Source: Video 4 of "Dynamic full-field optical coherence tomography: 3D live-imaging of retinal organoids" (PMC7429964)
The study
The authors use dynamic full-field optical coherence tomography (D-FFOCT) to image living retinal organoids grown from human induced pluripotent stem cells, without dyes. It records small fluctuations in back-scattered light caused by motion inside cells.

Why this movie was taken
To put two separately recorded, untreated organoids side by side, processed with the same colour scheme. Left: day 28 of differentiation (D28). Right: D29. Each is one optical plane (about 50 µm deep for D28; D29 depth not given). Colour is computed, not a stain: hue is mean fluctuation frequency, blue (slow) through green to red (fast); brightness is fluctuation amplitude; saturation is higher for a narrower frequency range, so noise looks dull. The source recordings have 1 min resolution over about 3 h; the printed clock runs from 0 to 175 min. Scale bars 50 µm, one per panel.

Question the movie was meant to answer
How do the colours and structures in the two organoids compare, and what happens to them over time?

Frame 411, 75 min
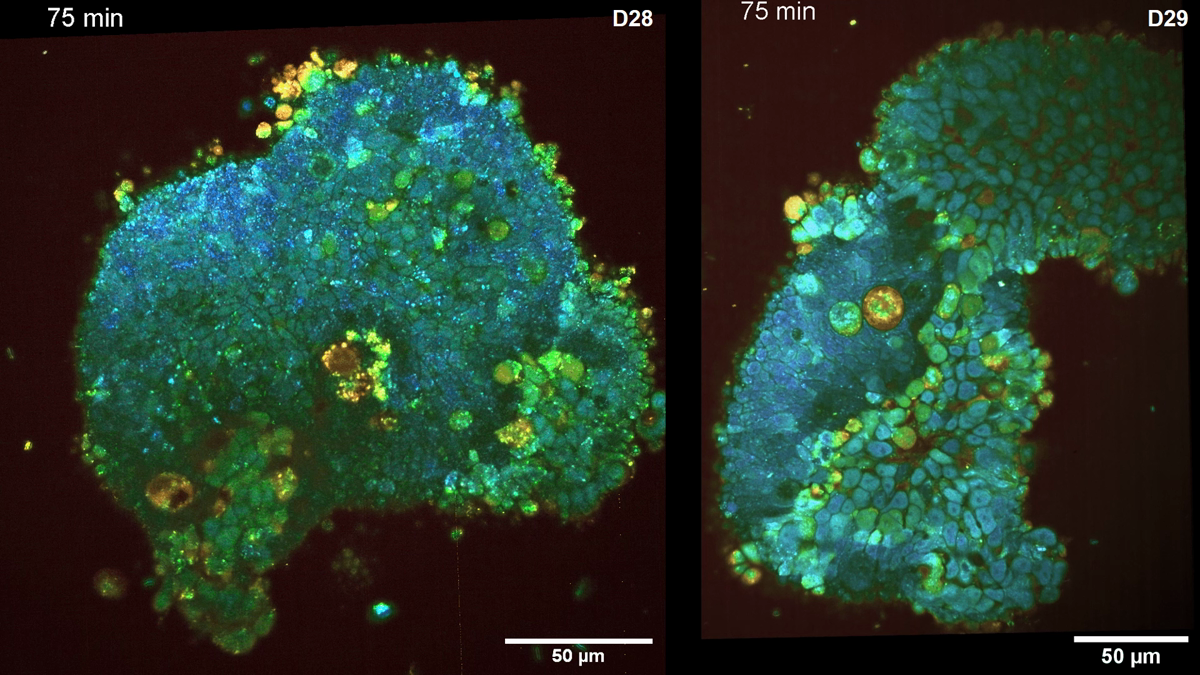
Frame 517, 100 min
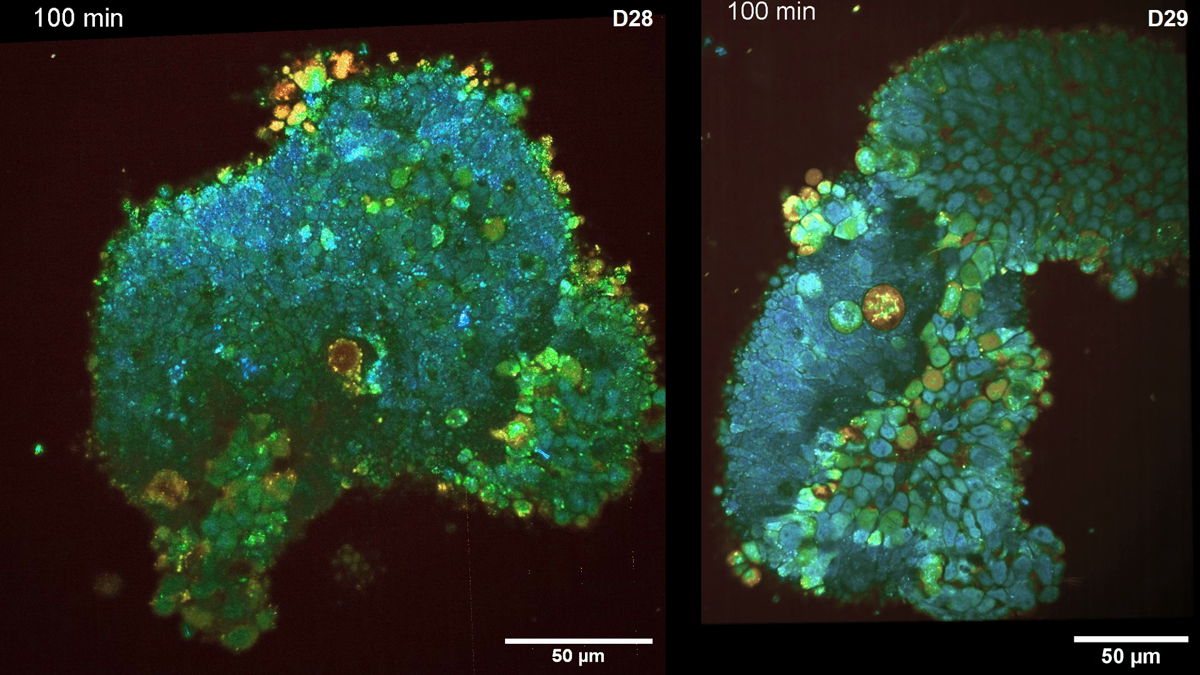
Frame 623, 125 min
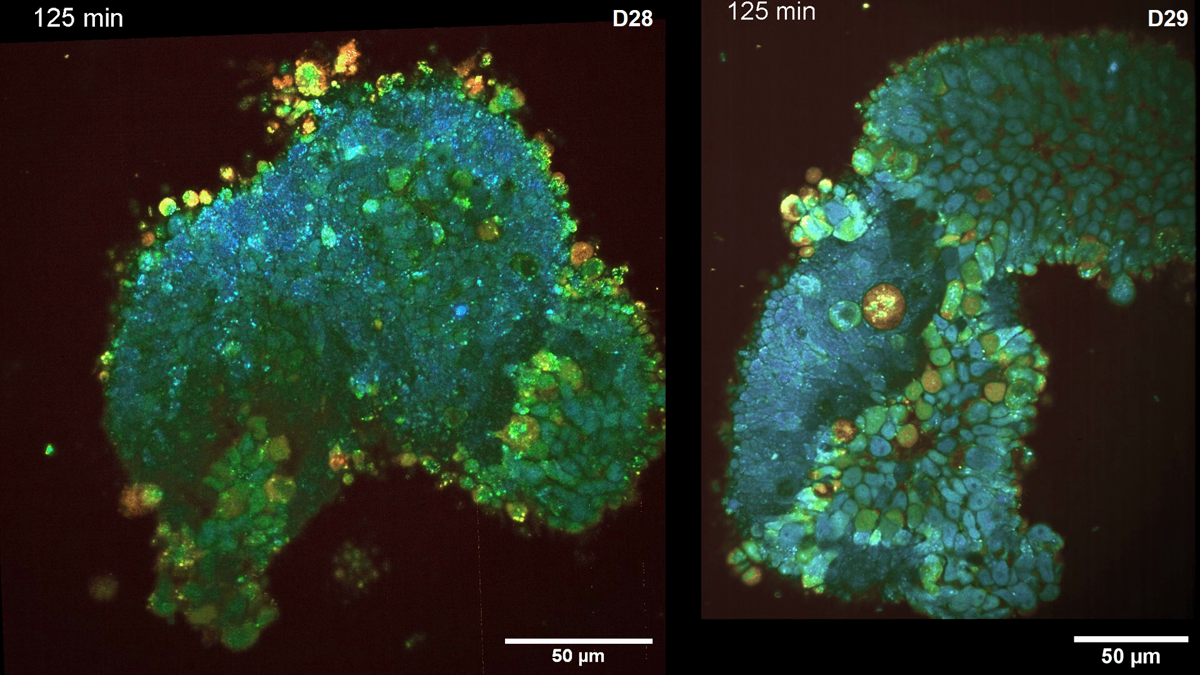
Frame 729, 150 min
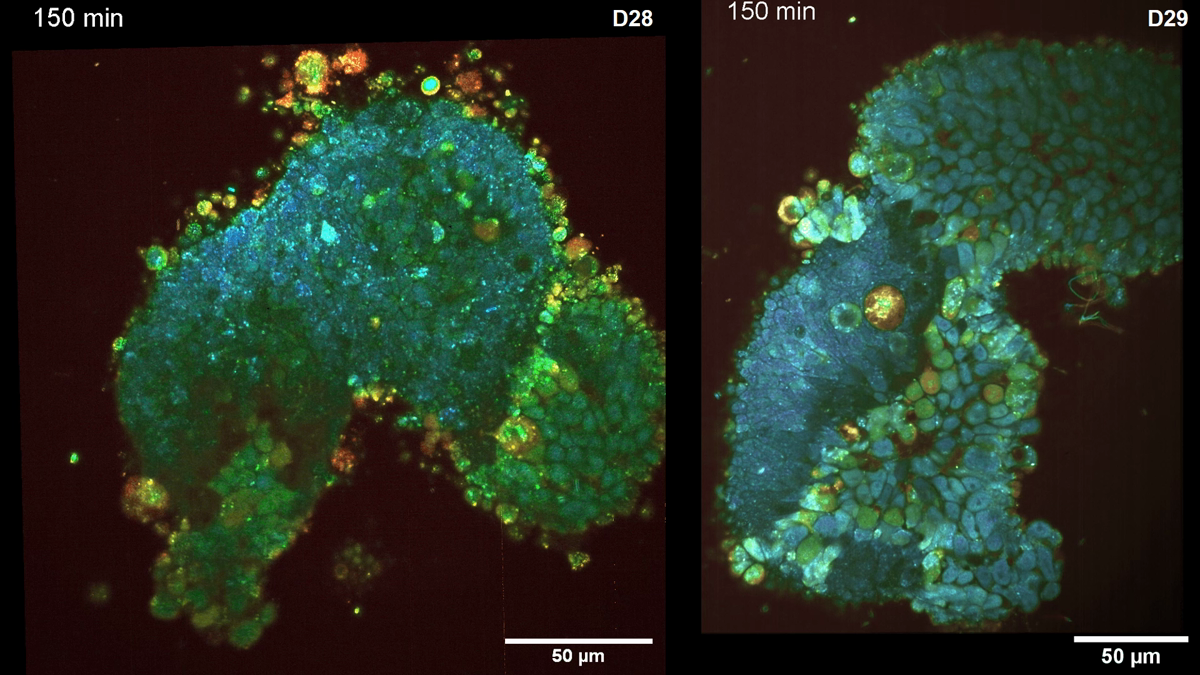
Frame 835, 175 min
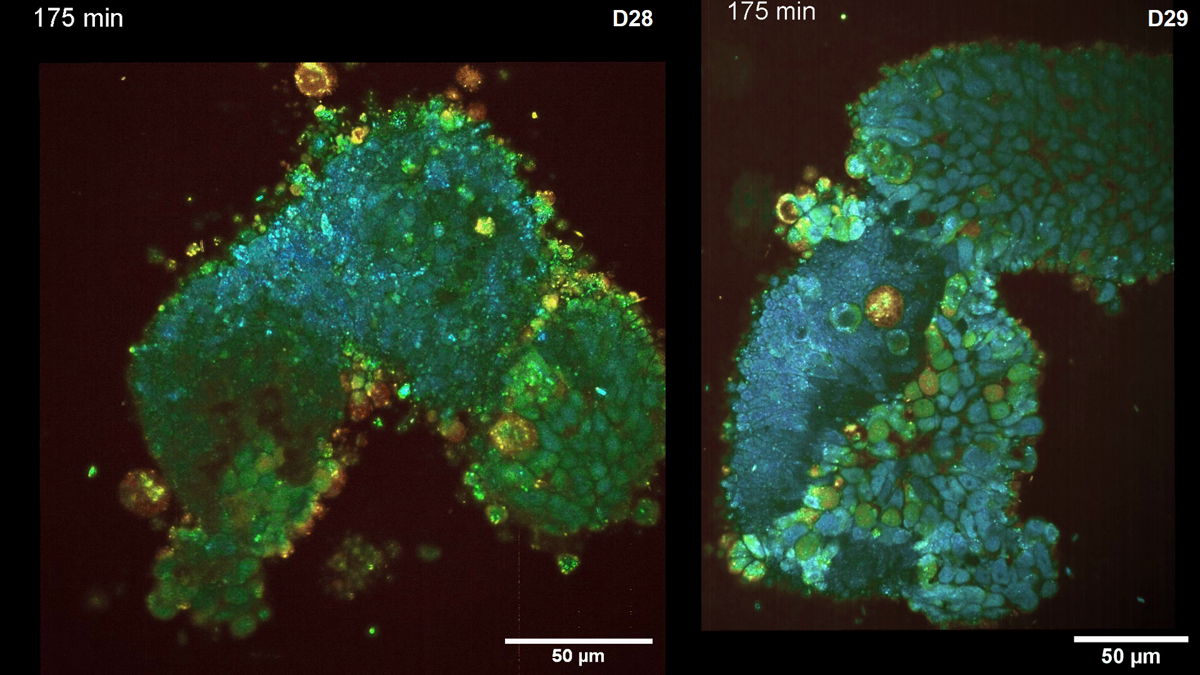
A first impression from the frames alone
The cleft ends where the cavity used to be, so the inner cavity may have opened to the outside. Seen: the cavity holds one large fast body at 107 min and is gone by 113 min, leaving a knot of bright puncta. A gap opens at the lower border from about 125 min, deepens until about 140 min, and its apex stops roughly 10 µm from the old cavity site. Fast round bodies then crowd that apex at 163 to 175 min. Inference: the two events may be one process, in which debris-filled tissue gives way, the lumen loses its contents and the weakened wall splits along the same line. The delay of 12 to 15 min between closure and opening would suit wall failure after loss of pressure or cells. The notes treat collapse and cleft largely as separate events. Tilt or axial drift bringing a pre-existing fold into the plane remains possible.

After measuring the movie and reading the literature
A cleft ends near a vanished organoid cavity
In one retinal organoid a debris-filled hole closes and a cleft later reaches almost the same place, but no channel joins them in the imaged plane and the tissue appears to tilt during filming, so the hole opening to the outside is not shown.

What cannot be tested comes first: there is no 3D imaging after the start, so an opening of the hollow in another plane can be neither shown nor excluded, and every statement concerns one closure and one cleft in one organoid.

In the 28-day organoid a hollow full of fast, bright debris lies near the centre. Its fast area rises until about 42 min, then falls. One ~10 µm body remains at 107-110 min and is gone by 113. The change is local, in 1 of 5 boxes, so it is not an editing or refocusing jump.

Below, the border between two lobes becomes a cleft. Its fast phase is real, 45 to 69 µm deep between 126 and 140 min, and it stops level with the hollow's old lower edge. Place and end stage of the first reader hold.

The sequence does not. At the cleft site the border retreats from about 40 min, while the hollow is declining. Two slow trends in one organoid say little about cause. When the hollow closes, some 30 µm of tissue separates it from the outside, and no dark in-plane channel joins them then or before the cleft arrives. The test would miss a channel as hazy as the hollow itself. The fast phase starts as a dark patch behind rim cells near the outer border and extends inward.

The depth stack of the same organoid adds a partial test. A left patch matches steadily shallower planes, 45 to 30 µm by 108 min, with good scores. A right patch goes the other way, 41 to about 51 µm, with weak late scores. Patches at the cavity and at the cleft show no usable trend. Tilt, or equivalent deformation, is therefore supported in 2 of 4 patches and unproven where it matters most. Tilt alone is not enough either: the cavity spans about 7-64 µm, and no sampled en-face plane in that range has a concavity above ~17 µm. Oblique sections were not computed.

I conclude that the organoid really changed shape, and probably tilted, while its hollow closed, and that the cleft meets the old hollow in this section. The cause is untested. The paper's Fig. 2d already shows hollow, closure and cleft in one row, commenting only on the disappearing cells. A fast z-stack with dextran dye across 100-145 min would decide.

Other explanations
1. Lumen opens to the outside (first reader), ~0.13. For: same site; cleft deepening and cavity decline both run from ~40 min; bodies at the apex. Against: the lowest green-channel barrier from the outside to the cavity site stays 57-65 at all sampled times from 104 to 152 min while outside is 9-12 (59 at 108, 60 at 112), and the cavity closed in plane ~15 min before the cleft arrived. The barrier to the line at the old lower edge drops only at 156 min (53 to 41). Weak point of this test: the cavity's own darkest level is 43-56, so a channel as hazy as the cavity could be missed; only a dark, medium-like channel is excluded. A channel in another plane is untested.
2. Pure axial drift or rigid tilt bringing in an existing fold, ~0.17. For: ~5 µm/h drift, plane locking with renewed target, left-patch shift. Against: cavity spans ~7-64 µm and no comparable cleft in en-face planes there. Oblique sections not tested; planes below 64 µm could not be measured reliably and show a notch by eye at the lower right.
3. Unlinked events: central debris cells die and disappear (authors' reading) while surface cells are shed at an indentation, ~0.15. For: fast round cells all along the late border. Against: only shared place and overlapping timing, n = 1.
Contents may also have moved deeper: planes at 78-98 µm show a broad dim region below the cavity, either lumen or signal loss.

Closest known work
PMC7429964 (source, opened): nearest; the same recording, both events pictured in Fig. 2d, only the disappearance explained. Left as new: the overlap in time, the apex position, the local nature of closure, and the tilt evidence.
PMC10539404 (opened, passages): nearest other paper; D-FFOCT of retinal organoids over days, rosette lumens forming by reorganisation of the peripheral neuroepithelium with hinge regions. Same method and tissue; lumen formation, not closure with a cleft.
PMC12390842 (opened, passages): light-sheet of brain organoids, lumen fusion and falling lumen volume. No cleft opening outward in the passages read.
PMC12384366 and PMC12807866 (not opened, abstracts): dying HeLa cells by FF-OCT; lumen pressure in pancreatic organoids.
Six searches returned no paper on a cleft meeting a closed debris-filled lumen.

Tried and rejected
Whole-frame jump at closure: rejected. Debris cluster outside the tissue as a focus reference: not usable as proof. Its patch correlation is 0.78-0.80 for 105-120 and 120-135 min, but 0.43 for 125-140, an implausible shift at 140-155, and 0.19 at 60-75, when the box still held changing tissue. Matching section area to one stack depth (about 41 to 27 µm) as the whole explanation: rejected, cavity open at 27 µm. Stack matching: a check gave no output, a check used a wrong window and was discarded, a check stopped early and gave a false cavity match (3 µm), a check stopped at 17 min and put the cavity patch at 28-30 µm, unlike a check's 36 and 13 µm, another sign that the cavity match is unreliable. Stack concavities deeper than 64 µm are likely threshold or field-edge effects and were not used.

